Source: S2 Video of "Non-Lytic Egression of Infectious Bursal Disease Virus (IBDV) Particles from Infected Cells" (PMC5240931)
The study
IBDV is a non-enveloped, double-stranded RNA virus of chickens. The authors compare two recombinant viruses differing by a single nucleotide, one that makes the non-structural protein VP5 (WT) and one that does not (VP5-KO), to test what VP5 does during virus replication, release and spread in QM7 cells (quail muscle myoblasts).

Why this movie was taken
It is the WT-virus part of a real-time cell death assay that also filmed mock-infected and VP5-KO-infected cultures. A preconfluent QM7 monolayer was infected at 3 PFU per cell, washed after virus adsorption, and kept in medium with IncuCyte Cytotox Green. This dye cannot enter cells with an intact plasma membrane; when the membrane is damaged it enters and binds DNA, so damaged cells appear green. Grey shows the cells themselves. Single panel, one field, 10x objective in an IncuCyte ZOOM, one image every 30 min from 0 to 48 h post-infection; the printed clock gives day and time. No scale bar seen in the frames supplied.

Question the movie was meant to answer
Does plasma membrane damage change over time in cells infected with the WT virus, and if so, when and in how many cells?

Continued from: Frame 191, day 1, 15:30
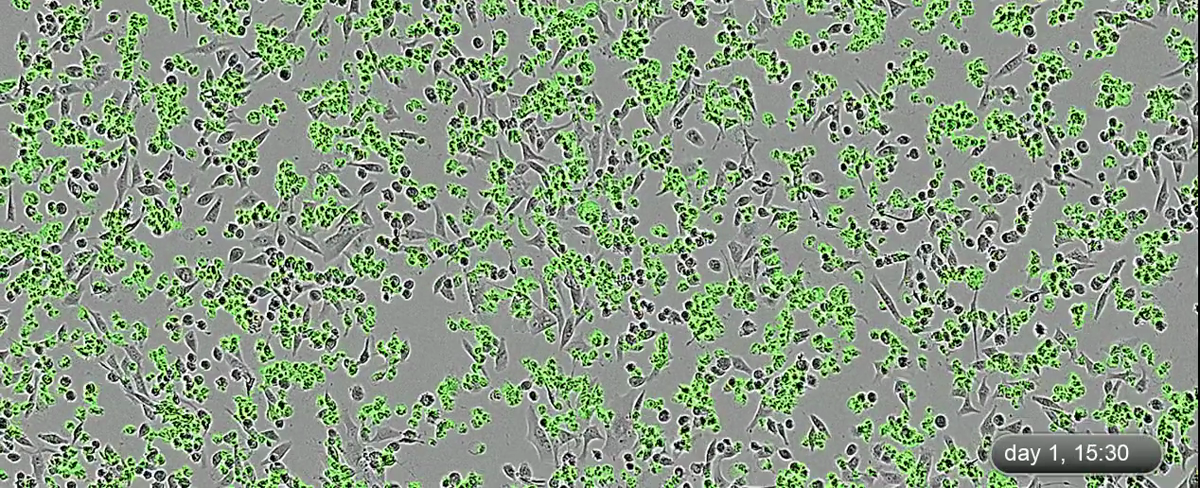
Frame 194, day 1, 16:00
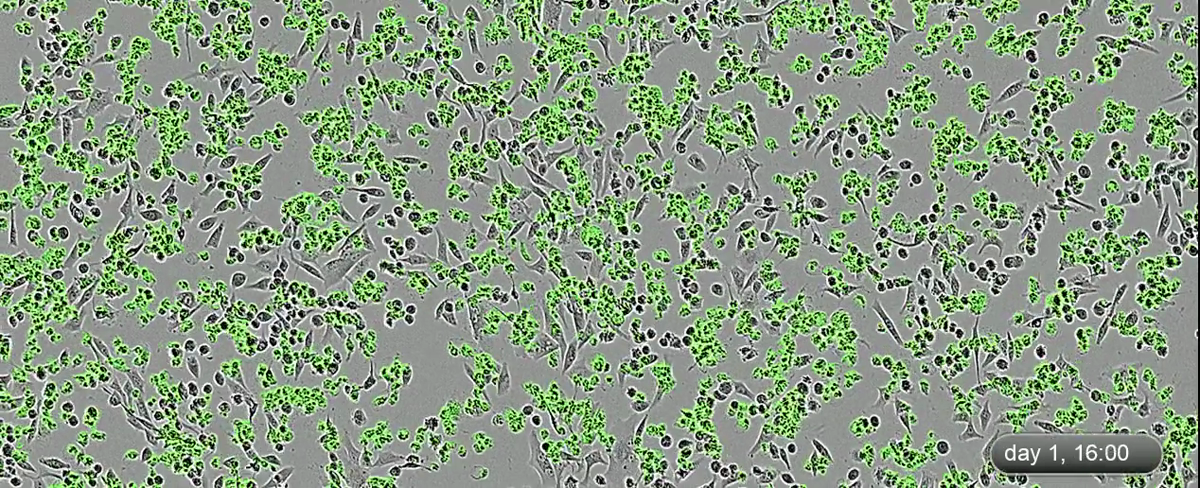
The infected myoblasts hardly change state in this half hour at about 40 h. The whole culture is displaced slightly in view, so most of the apparent movement is not cell migration.

The swollen central cell that leaked earlier stays strongly stained and in one piece. Its dye-filled body has therefore not dispersed 1.5 h after the breach, so a ruptured cell can leave a lasting, attached corpse and the stained area largely adds up past deaths. Lower down, a dark, knobbly group and several smooth rounded cells still exclude Cytotox Green, as does a large round cell with vacuole-like interior structures. Neither blebbing nor vacuolation therefore sets a fixed delay before leakage.

Left of centre, one stained cluster looks broader, perhaps because an adjoining cell has leaked, though corpses may simply have shifted. The continued mix of sealed and leaky cells fits slow, staggered death, but cannot show whether the sealed ones are shedding virus.

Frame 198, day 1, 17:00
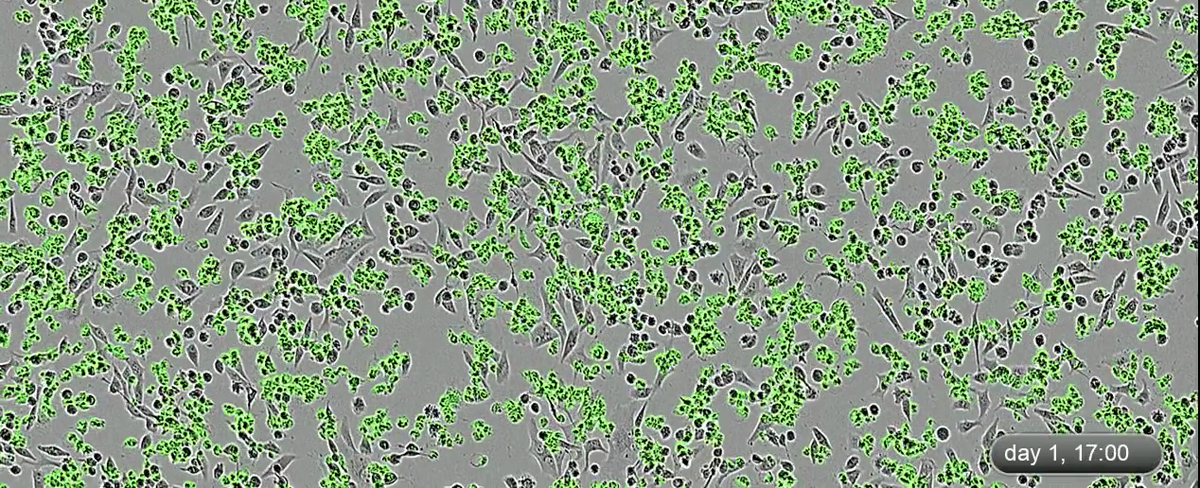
The infected myoblasts are barely adding new breaches by 41 h, but sealed cells are still remodelling, and one near the centre shows that blebbing can come and go. It is smooth, round and dye-free at 16:00, beaded by 16:30, and still excludes Cytotox Green at 17:00. This is not its first such change: it was dark and spiky between about 12:00 and 14:00, then became smooth and round for the next two hours. Its cortex is therefore contracting in bouts, probably through actomyosin, while its membrane stays sealed, so beading alone does not show that a cell has committed to apoptosis. Just above it, a dark, knobbly group that is mostly dye-free at 16:30 is partly stained by 17:00, consistent with a breach after blebbing.

A spiky, knobbly cell below behaves like the first: it becomes more compact and rounder by 17:00 and stays sealed, perhaps by retracting its blebs. The large vacuolated cell lower down also still holds out, while the swollen central corpse stays stained. Overall dye coverage hardly changes, although the surviving cells are far from static.

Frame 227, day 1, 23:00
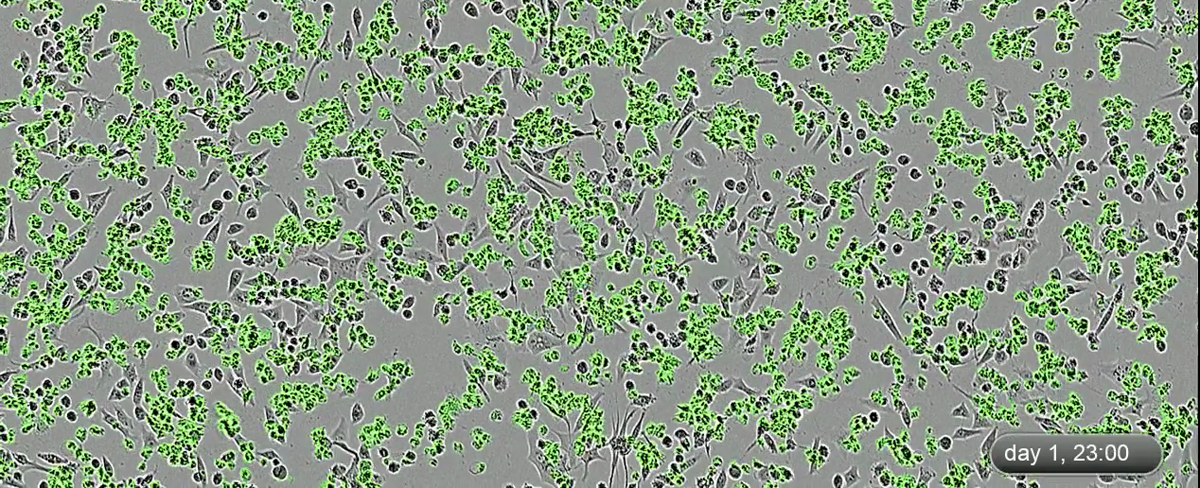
The infected myoblasts reach a plateau: dye-stained area stays near 15% of the field between 41 and 47 h, yet individual sealed cells are still changing. The cell near the centre that was beaded at 16:30 to 17:00 smooths out, becomes angular by 19:00 and is a flat, spread cell by 20:30, and just below it a spread cell takes the place of the knobbly one at about 18:30, probably the same cell, before contracting again by 21:00. Neither spreading cell takes up Cytotox Green, so rounding and blebbing can be reversed in at least some cells, and those cells keep a working cytoskeleton and sealed membranes.

Lower in the sheet, a broad, thin cell area gives way by 22:00 to a dense, granular centre with long, fine processes fanning outward, and it remains largely dye-free at 23:00. One or more spread cells probably contracted while their edges stayed anchored, leaving retraction fibres; loss of adhesion again comes before any leak.

The swollen central corpse remains a single, stained round body throughout, more than eight hours after it leaked, so corpses can persist and the plateau need not reflect their loss. Whether the sealed survivors escaped infection or merely progress slowly is unknown.

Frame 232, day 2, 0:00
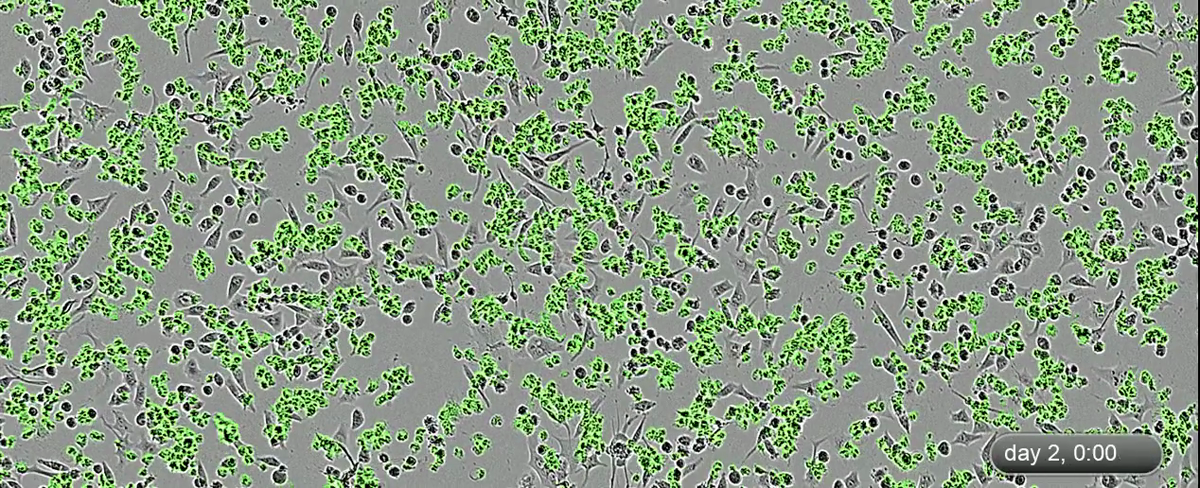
The infected myoblasts end the 48 h recording in a mixed state: most clusters have leaky membranes, but a sealed minority is still changing shape.

Near the centre, below a star-shaped cell, a thin, spread cell contracts into a rounded, bubbly body between 47 and 47.5 h without taking up Cytotox Green. By 48 h it is a small dark cluster, apparently joined to the star-shaped cell by a thin strand, probably a retraction fibre. This may be a late survivor entering the death sequence, with cytoskeletal collapse again ahead of any breach, but contraction alone is no proof, since other sealed cells have spread again after it. A nearby pair of smooth round cells and several spread cells stay sealed. Overall dye coverage barely changes.

Across the movie, membrane damage begins in scattered cells from about 8 h, becomes widespread after the mass rounding of 14:30 to 18:00, climbs fastest from about 23 to 33 h, and flattens from about 39 h while sealed cells are still present. The late arrest therefore means that remaining cells seldom reach breach, not that none are left. The long sealed phase leaves time for release before rupture, but the movie cannot show that release.

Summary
QM7 myoblasts infected with WT IBDV first lose shape and adhesion, then, after very variable delays, the plasma membrane barrier that excludes Cytotox Green. At 0 h they form an aligned, preconfluent sheet with only sparse dye-positive spots. The sheet stays largely intact to about 14:30, although scattered leaky cells increase from about 8 h. Between about 14:30 and 18 h, small rounded bodies appear across the whole field, consistent with a broadly synchronous first infection round. By 24 h the bundles are dissolving and dye-positive clusters are widespread, yet many rounded and most spread cells remain sealed. Individual membranes often fail within one 30-min interval, while the culture declines over more than a day, so the gradual rise reflects staggered onset. Stained area climbs fastest between about 23 and 33 h and flattens near 15% of the field from about 39 h. At 48 h most clusters are leaky, but some spread and rounded cells still exclude dye. Some sealed cells round or bleb and then spread again, so those changes do not by themselves mark death. Apoptosis with secondary necrosis is probable, though unproven; some cells swell and rupture.

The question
Yes: plasma membrane damage increases strongly over time. Stained area is below 0.1% of the field to 8 h, about 0.35% at 12 h, 1.2% at 18 h, 4% at 24 h, 11% at 32.5 h and 15% from 39 h. "How many" is answered only partly: cells fragment into several stained bodies, corpses accumulate, and no total cell count is available. The companion movies help with cause. The mock-infected sheet stays spread and fills its gaps, with only about 0.6% of its field stained at 48 h, so most of the damage is viral. The VP5-KO culture starts slightly later but becomes just as leaky from about 22 h and keeps climbing to about 22% at 48 h, so VP5 is not required for membrane damage here. With one field per condition and unequal starting density, the size of the difference should not be over-read. Dye entry does not measure virus release.

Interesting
First, rounding and blebbing commonly precede leakage, by about half an hour to about 20 h. This could leave a window for virus exit from sealed cells. Other work supports VP5 in progeny release and spread (PMC4401730); if VP5-KO cells leak as readily as WT cells, such a role would not simply be lysis. The order is well supported; release is speculation here. Imaging annexin V or a caspase reporter with the dye, with and without caspase inhibitor, while titrating supernatant virus, would test both.

Second, some cells become vacuolated. One near the centre rounds at about 18 h, flattens at about 29 h, contracts again, then balloons and leaks between 38 and 38.5 h without separating into beads; its corpse is still in place at 48 h. This might be a lytic ending, as in the gasdermin E-dependent death described for IBDV in chicken fibroblasts (PMC13471472), or endosomal stress, since the virus replicates on endosomes (PMC11884790). Confidence is low, because few cells were followed. Endosome and lysosome markers, gasdermin E loss and electron microscopy could separate these.

Third, a sealed minority still spreads and contracts at 47 to 48 h while new breaches have almost stopped, and at least one of these cells blebbed and then re-spread. They may be uninfected, late-infected or resistant. Their persistence is clear; the cause is unknown. Live viral reporters, or staining for VP3 after imaging, would show which are infected, and sorting and reinfecting them would test resistance.

